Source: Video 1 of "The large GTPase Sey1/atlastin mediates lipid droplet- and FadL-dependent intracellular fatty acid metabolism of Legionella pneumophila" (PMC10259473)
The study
The authors infect amoebae with L. pneumophila, which lives inside a Legionella-containing vacuole (LCV), and ask how the LCV and host lipid droplets (LDs) behave towards each other. They test the host GTPase Sey1 and bacterial factors, including the secreted effector LegG1.

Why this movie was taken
It is the reference condition, parental amoebae (Ax3) with wild-type bacteria (JR32), for comparison with sey1 and legG1 mutants. Amoebae were fed 200 µM palmitate overnight and infected at MOI 5. Markers: P4C-GFP (LCV marker; green), mCerulean (bacteria; blue), mCherry-Plin (perilipin, LD coat) and LipidTOX Deep Red (neutral lipid). The last two appear in orange to red; which shade is which is not stated. Live confocal imaging, deconvolved. Infected cells were recorded for 60 s at each of several times after infection; the file seems to join these recordings, so the view may change and the printed clock may restart. Scale bar 0.5 µm.

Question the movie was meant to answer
Do lipid droplets touch the LCV, and if so, for how long?

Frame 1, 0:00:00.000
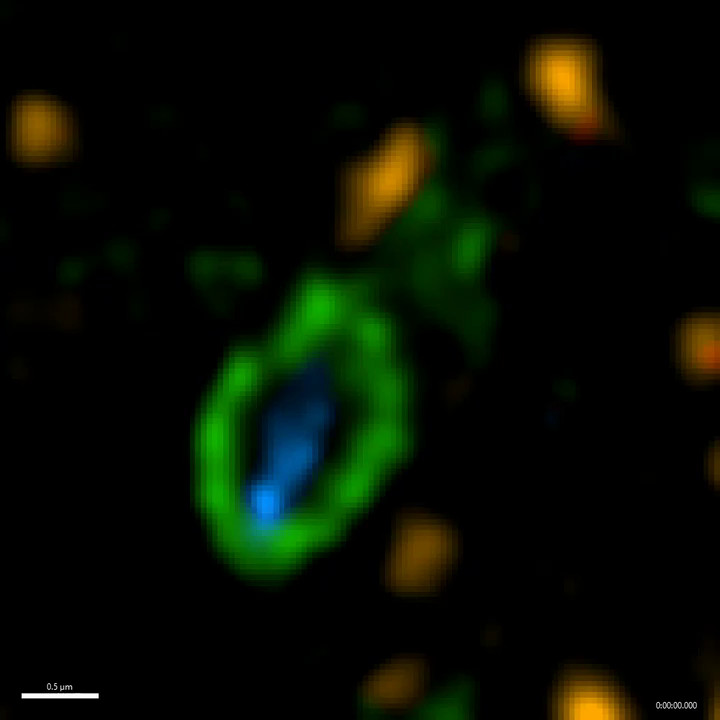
The amoeba is housing a single Legionella inside a membrane compartment it would normally have sent for digestion. In earlier work, the bacterium's type IV secretion system injects effectors that steer the vacuole away from lysosomes, enrich its membrane in the lipid PtdIns4P and recruit ER. P4C-GFP binds PtdIns4P, and here it forms a nearly continuous ring around the mCerulean-positive rod, so this vacuole has already acquired LCV identity. The ring is about 1.9 µm long and 1.2 µm wide, leaving roughly 0.3 µm of lumen on each side of the fluorescent rod, so the membrane is not tightly moulded to the bacterium but has no room for a replicating colony.

The amoeba stores the supplied palmitate as neutral lipid in droplets bounded by a phospholipid monolayer and perilipin, which in Dictyostelium moves from cytosol to droplets when fatty acid is supplied (PMC5245797). Several droplets, roughly 0.4–0.8 µm long, lie in the surrounding cytoplasm. Some show a patch of the second droplet signal at one edge, so coat and core signals may not overlap fully.

The experiment asks whether these droplets dock on the LCV, a possible route for fatty acids to the bacterium. None clearly touches the ring now: the two nearest, one beyond a pole and one beside the flank, remain about 0.3 µm away. The polar droplet instead abuts a fainter P4C-positive patch, probably other PtdIns4P-bearing host membrane. Contacts above or below this plane would be missed.

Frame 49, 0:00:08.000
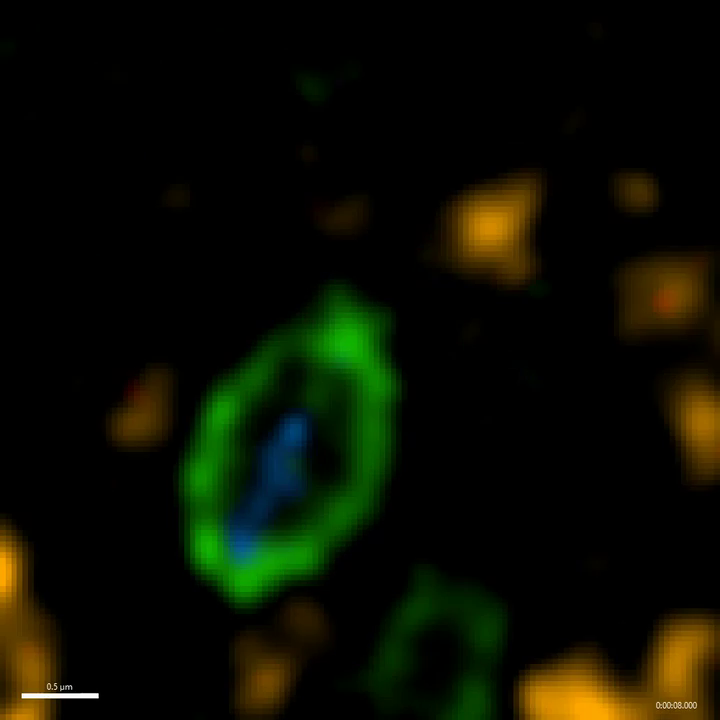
Lipid droplets are probing the LCV's surroundings without docking stably. Near the pole with the strongest P4C signal, droplets come and go within seconds. At about 3–4 s one reaches roughly 0.2–0.3 µm from that pole, with faint signal from the second droplet marker spanning the gap; by 8 s the nearest bright droplet there is about 0.6 µm away. This was a near miss rather than a resolved contact. Such shifts probably reflect cytoplasmic streaming or cytoskeletal transport, with movement through the focal plane adding apparent arrivals and losses. A dim droplet now sits about 0.3 µm from the opposite pole.

The faint P4C patch does look like host membrane: it lies against the LCV flank at about 2 s, then a separate ring about 0.6 µm wide appears nearby and leaves view. A compact P4C-bright spot also stays on one LCV pole throughout, and at 4 s a small ring-like profile nests beside it. It may be an attached PtdIns4P vesicle, since LCVs in Dictyostelium capture such vesicles, many from the Golgi (PMC6299486), or simply folded vacuole membrane. A larger P4C ring enters elsewhere, perhaps another endomembrane compartment. Fusion with the LCV is not evident, and its own PtdIns4P-rich boundary persists as the vacuole tilts back and forth by about 20°.

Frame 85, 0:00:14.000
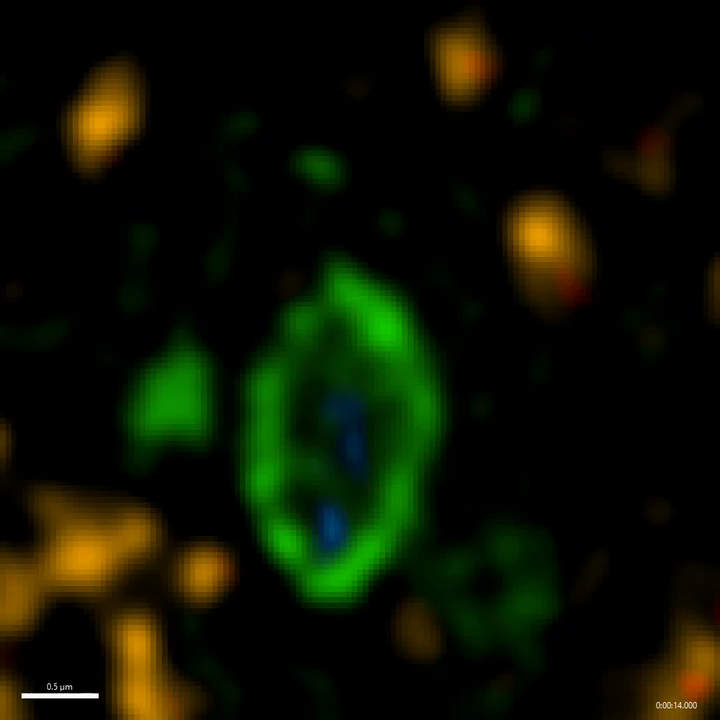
Droplets again approach the LCV flank without holding on. At about 9 s the vacuole swings nearly 40° within a second, and a pair of droplets carrying patches of the second LD marker lies about 0.15 µm from the P4C boundary, too close to separate touching from near contact. By 10 s, as the vacuole swings back, a gap of about 0.2 µm is visible. A larger group of bright droplets then gathers on this side from 11–12 s, and its nearest member hovers roughly 0.2–0.3 µm from the membrane, still about 0.25 µm away at 14 s. Any tether was therefore short-lived or absent, although exchange of individual droplets through the focal plane prevents a firm dwell time. A dim droplet is seen intermittently near the opposite pole, but no lasting dock is clear.

The neighbouring P4C ring stays near that pole throughout, so it is a persistent compartment rather than a brief passer-by. Beside the flank, faint P4C membranes give way to a compact bright patch at 14 s, probably a PtdIns4P-bearing compartment moving into focus. Neither visibly fuses with the LCV, which rocks but stays intact. The mCerulean breaks more likely reflect weak signal and focus than bacterial fragmentation.

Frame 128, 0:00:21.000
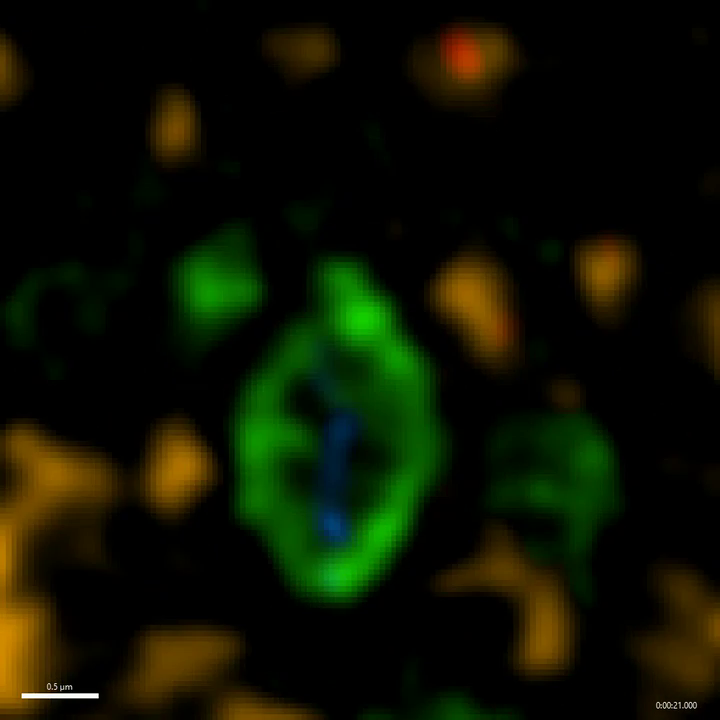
Droplets are now closing in on several sides of the LCV, but none yet shows a sustained dock. On one side, the clustered droplets stay about 0.4–0.5 µm from the P4C boundary until roughly 19 s. A droplet-bearing extension then reaches toward the vacuole, and a separate droplet lies only about 0.2 µm away at 21 s. A dimmer droplet lingers 0.2–0.3 µm from one pole, beside the neighbouring P4C ring, and at 19 s comes within about 0.1 µm of the membrane, the closest approach so far, before lying about 0.4 µm away at 20 s. On the other flank, a droplet appears within about 0.2 µm at 20 s and remains nearby. Cytoskeletal transport or local crowding could drive this, although focal drift may make different droplets look like one track. Patches of the second LD marker also occur on sides facing away from the LCV, so they do not mark a dedicated docking site.

The compact P4C body and the neighbouring ring each approach the LCV, at about 16 and 18 s, then separate visibly, arguing for transient proximity rather than fusion. The bacterium again appears as a nearly continuous rod, supporting focus as the cause of its earlier breaks.

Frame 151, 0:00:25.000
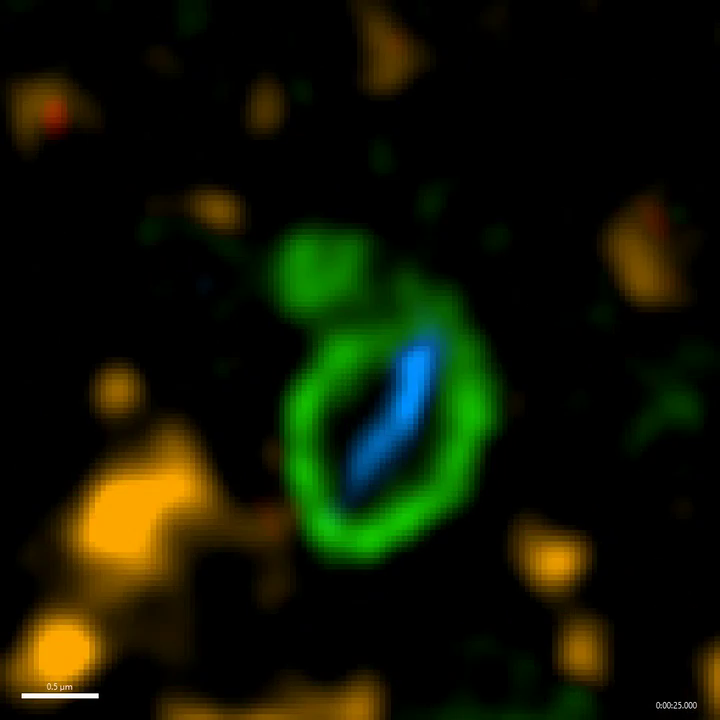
Lipid droplets now make their closest and most persistent approach to the LCV so far. A droplet meets the P4C boundary on the clustered-droplet side at 23 s, with no resolvable gap. Droplet signal is still against that side at 24 s, nearer the pole, and a dim remnant remains at 25 s, faintly linked to the large cluster behind. This could be one tethered droplet sliding along a moving vacuole, or successive droplets; its changing position and brightness cannot settle which, so about 2 s is contact time for the site, not a proven dwell time. The second LD marker lies on or near the LCV-facing side here, which is suggestive but not consistent among other droplets.

On the opposite flank, another droplet nearly touches at 23 s but has clearly withdrawn by 25 s, so engagement remains reversible.

The compact P4C body now abuts the LCV, with faint signal between them; both outlines persist, favouring contact over fusion. The vacuole tilts and looks shorter as the rod brightens, probably through reorientation into focus.

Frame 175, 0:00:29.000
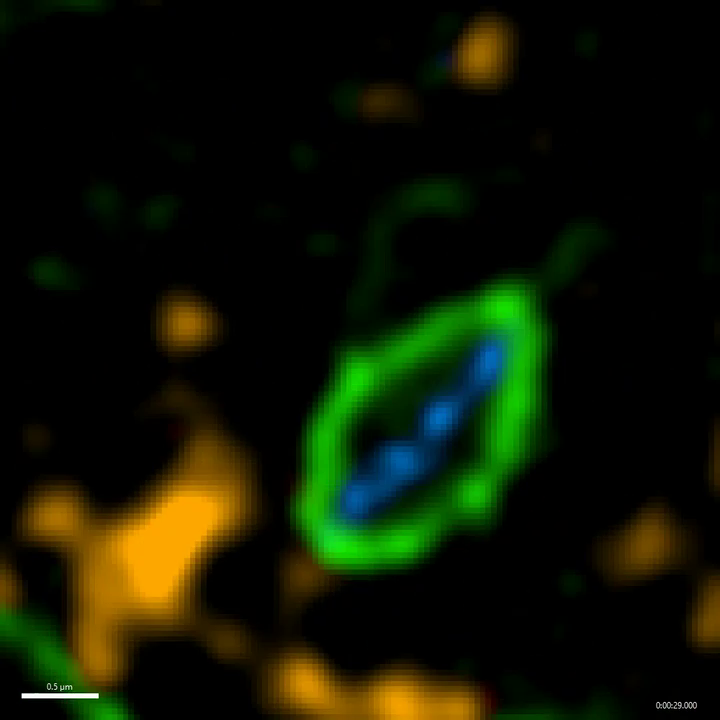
A lipid droplet now appears to be holding onto the LCV. Dim droplet signal stays at the same pole from 25 to 29 s, abutting the P4C boundary in most views and partly overlapping it at 27 s, even as the vacuole swings upright and tilts back. Moving with the LCV favours a physical tether over chance collision. With the approach at 23 s, the site has been engaged for about 6 s, although exchange of similar droplets remains possible. Red-shifted signal at the contact suggests the second LD marker, but it is too faint to assign a role.

The bulk droplet cluster separates into two bodies by 27 s and reconnects, staying roughly 0.3–0.6 µm away, so engagement is local. Droplets on the opposite flank remain unattached.

The compact P4C body is gone by 26 s without visible fusion. Thin P4C-positive strands near the LCV at 29 s may be host tubules; a membrane entering beyond the cluster is possibly plasma membrane.

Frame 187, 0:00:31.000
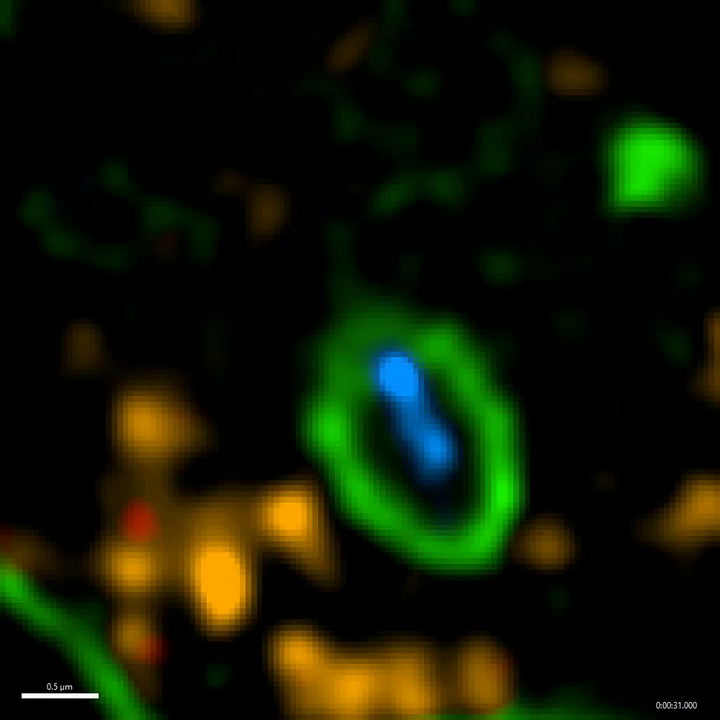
The pole-attached droplet has apparently let go, so the hold inferred at 29 s was reversible. As the LCV swings upright at 30 s, a dim droplet on that side sits roughly 0.3 µm from the P4C boundary instead of travelling with it, which weakens my earlier tether reading, although the original droplet may have left focus. Engagement then resumes at new places: by 31 s a bright droplet from the main cluster lies within about 0.1 µm of the near flank, and another nearly abuts the opposite side of the same pole. The vacuole's rotation, nearly 70° in 2 s, probably helps bring its membrane near different droplets. The droplets and the P4C band beyond them also shift together by about 0.15 µm per second, a drift the LCV does not share, so the surrounding cytoplasm is sliding past the vacuole.

The cluster resolves into separate droplets, so at least some of it was packed neighbours rather than one fused mass. Distinct second-marker spots lie mainly away from the LCV, again arguing against a dedicated docking patch. A bright P4C-positive body appears well away from the LCV, probably another host compartment.

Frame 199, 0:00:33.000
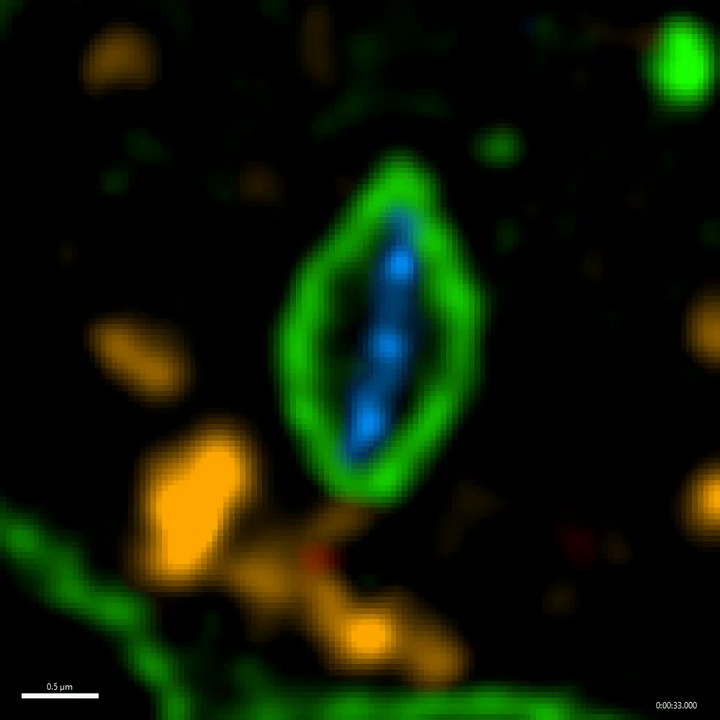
Droplet engagement is turning over again, with flank approaches giving way to a contact at the LCV pole. The vacuole swings back by roughly 35° over 2 s, and in the last second also moves about 0.5 µm away from the cluster and the cell edge. At 32 s the large cluster extends an arm toward the near flank, leaving roughly 0.15–0.2 µm, while a dim droplet still lies within about 0.1 µm of the P4C boundary on the other side of the pole. By 33 s the cluster is compact and about 0.3 µm away, and only faint signal remains, separated from the boundary, where the second droplet sat. A dim strand of droplet signal now meets the retreating pole itself and links it to the droplets behind; it could be a small droplet bridging the gap or blurred neighbours. A second-marker spot lies within this chain, about 0.4 µm from the LCV, so it is near the contact but not at it.

The vacuole looks longer and sharply outlined, with the rod visible almost from end to end, most likely because it has tilted into the focal plane rather than grown. The long P4C-positive band beyond the droplets now looks more like plasma membrane, where P4C is known to be prominent in Dictyostelium (PMC6299486); it would confine the droplets between LCV and cell edge.

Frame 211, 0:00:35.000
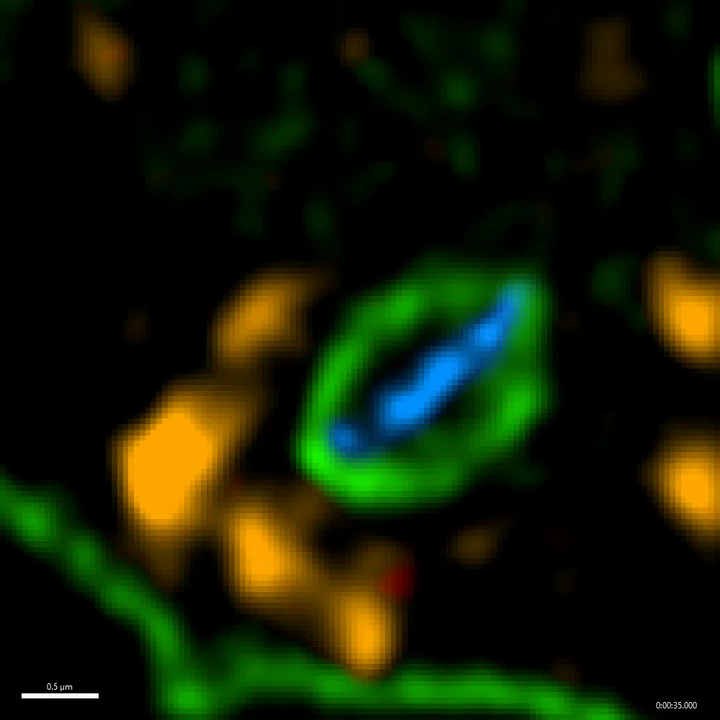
The LCV pole is keeping its droplet contact while the vacuole swings about 40°. Dim droplet signal meets the P4C boundary at 33 s, overlaps it at 34 s, and still abuts the same pole at 35 s, linking it to a brighter droplet behind. Surviving a rotation, mostly in the last second, again favours a physical attachment, though the turn pivots near this pole and successive droplets could replace one another, so about 2 s is contact time for the site only.

Other engagement stays loose. The large cluster sends an arm to within roughly 0.2 µm of the flank at 34 s and has drawn back by 35 s, when a separate droplet takes up a similar distance further along. Droplets now line that side in an arc, probably crowded between the LCV and the P4C-positive band, whose continuity supports plasma membrane. The second-marker spot at 35 s lies about 0.4–0.5 µm from the LCV, not at the contact.

The P4C ring looks shorter and broader, with blur inside one flank, which suggests out-of-plane tilt rather than remodelling.

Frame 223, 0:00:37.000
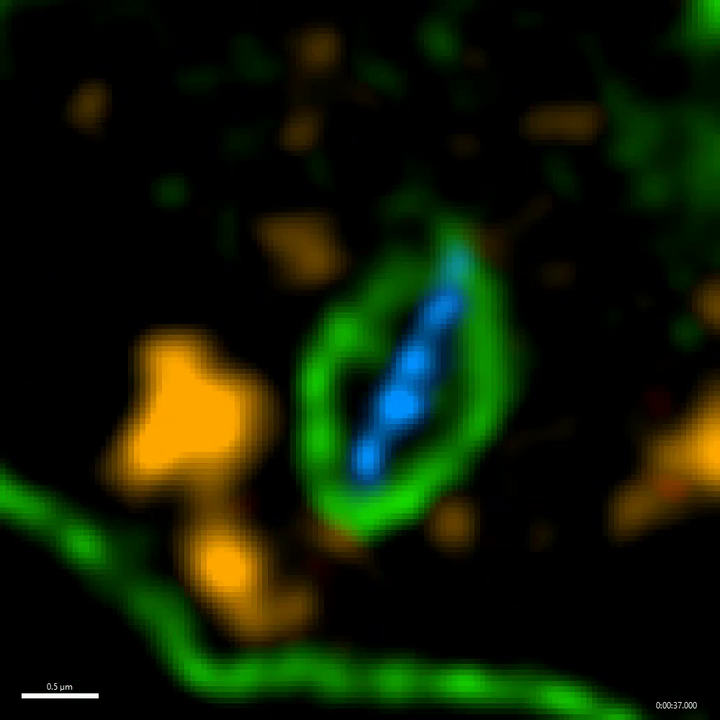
The LCV seems to be carrying a small piece of droplet material with it, which is better evidence for attachment than the earlier contacts. The vacuole reverses its swing by about 25° by 36 s, when its edge comes within about 0.6 µm of the presumed plasma membrane, then stops turning and shifts about 0.3 µm away from it, and droplet signal stays beside or at the same pole throughout. At 37 s this signal forms a cap partly overlapping the P4C boundary, while the brighter droplet behind has drawn away and their link has broken. That weakens the idea that the contact was only blur from neighbours, and the site has now been engaged for about 4 s, though replacement by another small droplet remains possible.

Elsewhere engagement still turns over on the cluster side. A small droplet nearly abuts the flank at 36 s, but by 37 s only a dimmer one lies near that side, about 0.2 µm away. The large cluster retracts its arm yet stays within roughly 0.2 µm of the flank. On the other flank, beside the engaged pole, a dim droplet already lies within about 0.1 µm of the membrane at 36 s, and one remains equally close and looks brighter at 37 s, so this side may be gaining a second partner.

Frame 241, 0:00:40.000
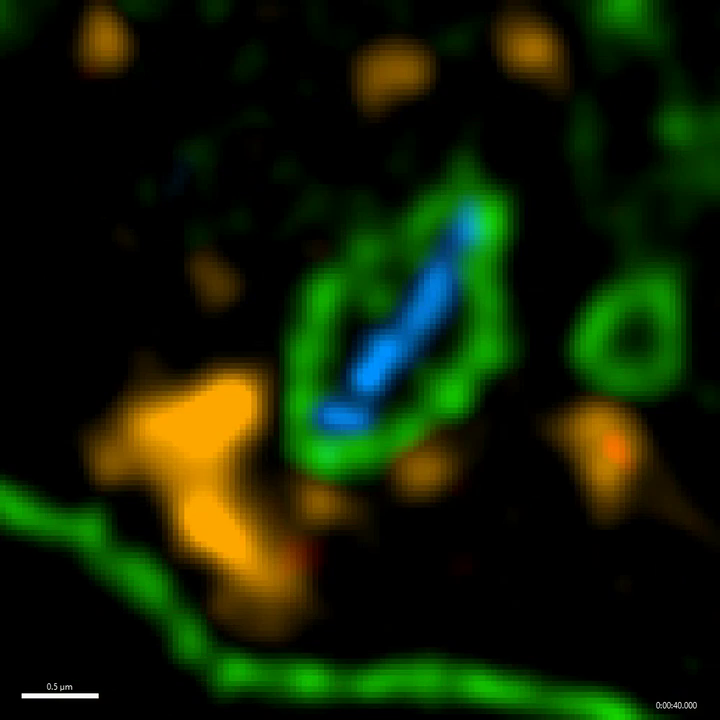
The LCV is exchanging one droplet partner for another. The pole cap I favoured as attached thins to faint droplet signal overlapping the P4C boundary at 38 s and is gone at 39 s, giving that site about 5 s of engagement before release, slippage or loss of focus. Meanwhile the droplet beside that pole stays within about 0.1 µm as the vacuole tilts roughly 20° and partly back, abuts the P4C boundary at 39 s and is still against it at 40 s after the vacuole has shifted roughly 0.5 µm away from the cell edge. The presumed plasma membrane stays put, so this is real movement of the vacuole. The droplet follows in the same general direction but only about half as far, as if it clings weakly and slips along the membrane toward the pole; cytoplasmic flow could also carry both. Another dim droplet lies just off the pole at 40 s, possibly renewing the earlier contact.

The cluster rejoins its neighbour and again comes within about 0.1–0.15 µm of the flank without clear docking. A P4C-positive ring, about 0.7 µm wide, appears on the opposite side and abuts a droplet carrying a second-marker spot, so droplets also approach other PtdIns4P-bearing membranes; crowding alone could explain some contacts.

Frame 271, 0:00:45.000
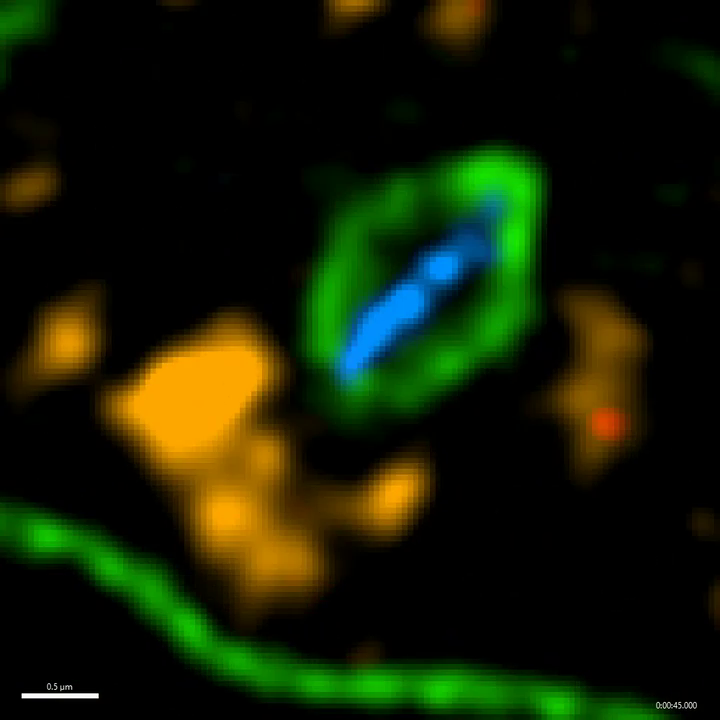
The LCV holds its new droplet partner for roughly 5 s, then pulls away from it. The droplet beside the pole still abuts the P4C boundary from 41 to 44 s, including as the vacuole swings about 25° upright; at 43 s an arm from the cluster also reaches this pole. Between 44 and 45 s the vacuole tilts back and its pole retracts by about 0.5 µm, leaving a gap of roughly 0.4 µm. The droplet hardly moves and remains faintly linked to the cluster, so whatever holds it there, perhaps neighbouring droplets or cytoskeleton, outlasts its hold on the LCV. This fits weak, reversible adhesion, although dimming at 42–43 s leaves exchange of droplets possible.

The cluster hovers between about 0.15 and 0.4 µm from the flank without clear docking there. The neighbouring P4C ring is gone by 41 s while droplets persist there, so that apparent contact was brief or lost from focus. Their second-marker spots do not face the LCV.

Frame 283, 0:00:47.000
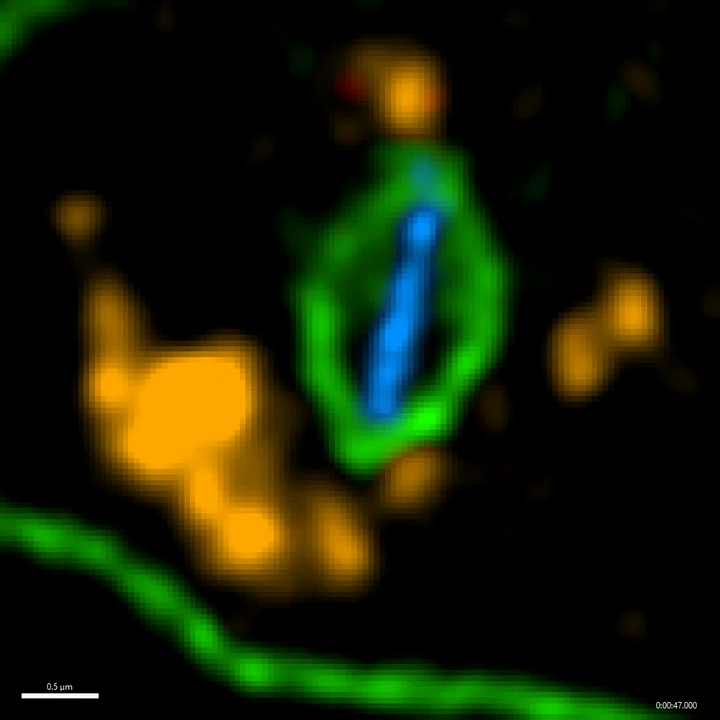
The LCV regains the droplet contact it lost at 45 s and gains another, so droplets now abut both poles at once. Near the cell-edge pole, the vacuole does much of the approaching: by 46 s its pole has returned about 0.3 µm toward the droplets, and a dim droplet meets the P4C boundary. A droplet still abuts there at 47 s, through a roughly 30° swing that happens mostly in the last second. It could be the earlier droplet dimmed by focus or a replacement, while a brighter neighbour stays slightly apart. At the opposite pole, a droplet closes from about 0.3 µm to contact as that pole swings beneath it. LCV rotation probably creates contacts as well as breaking them.

Second-marker spots on or beside the new droplet do not face the membrane, so they still mark no docking site. The cluster, joined at 46 s, partly resolves by 47 s and stays 0.2–0.3 µm away, as expected for packed, mobile neighbours.

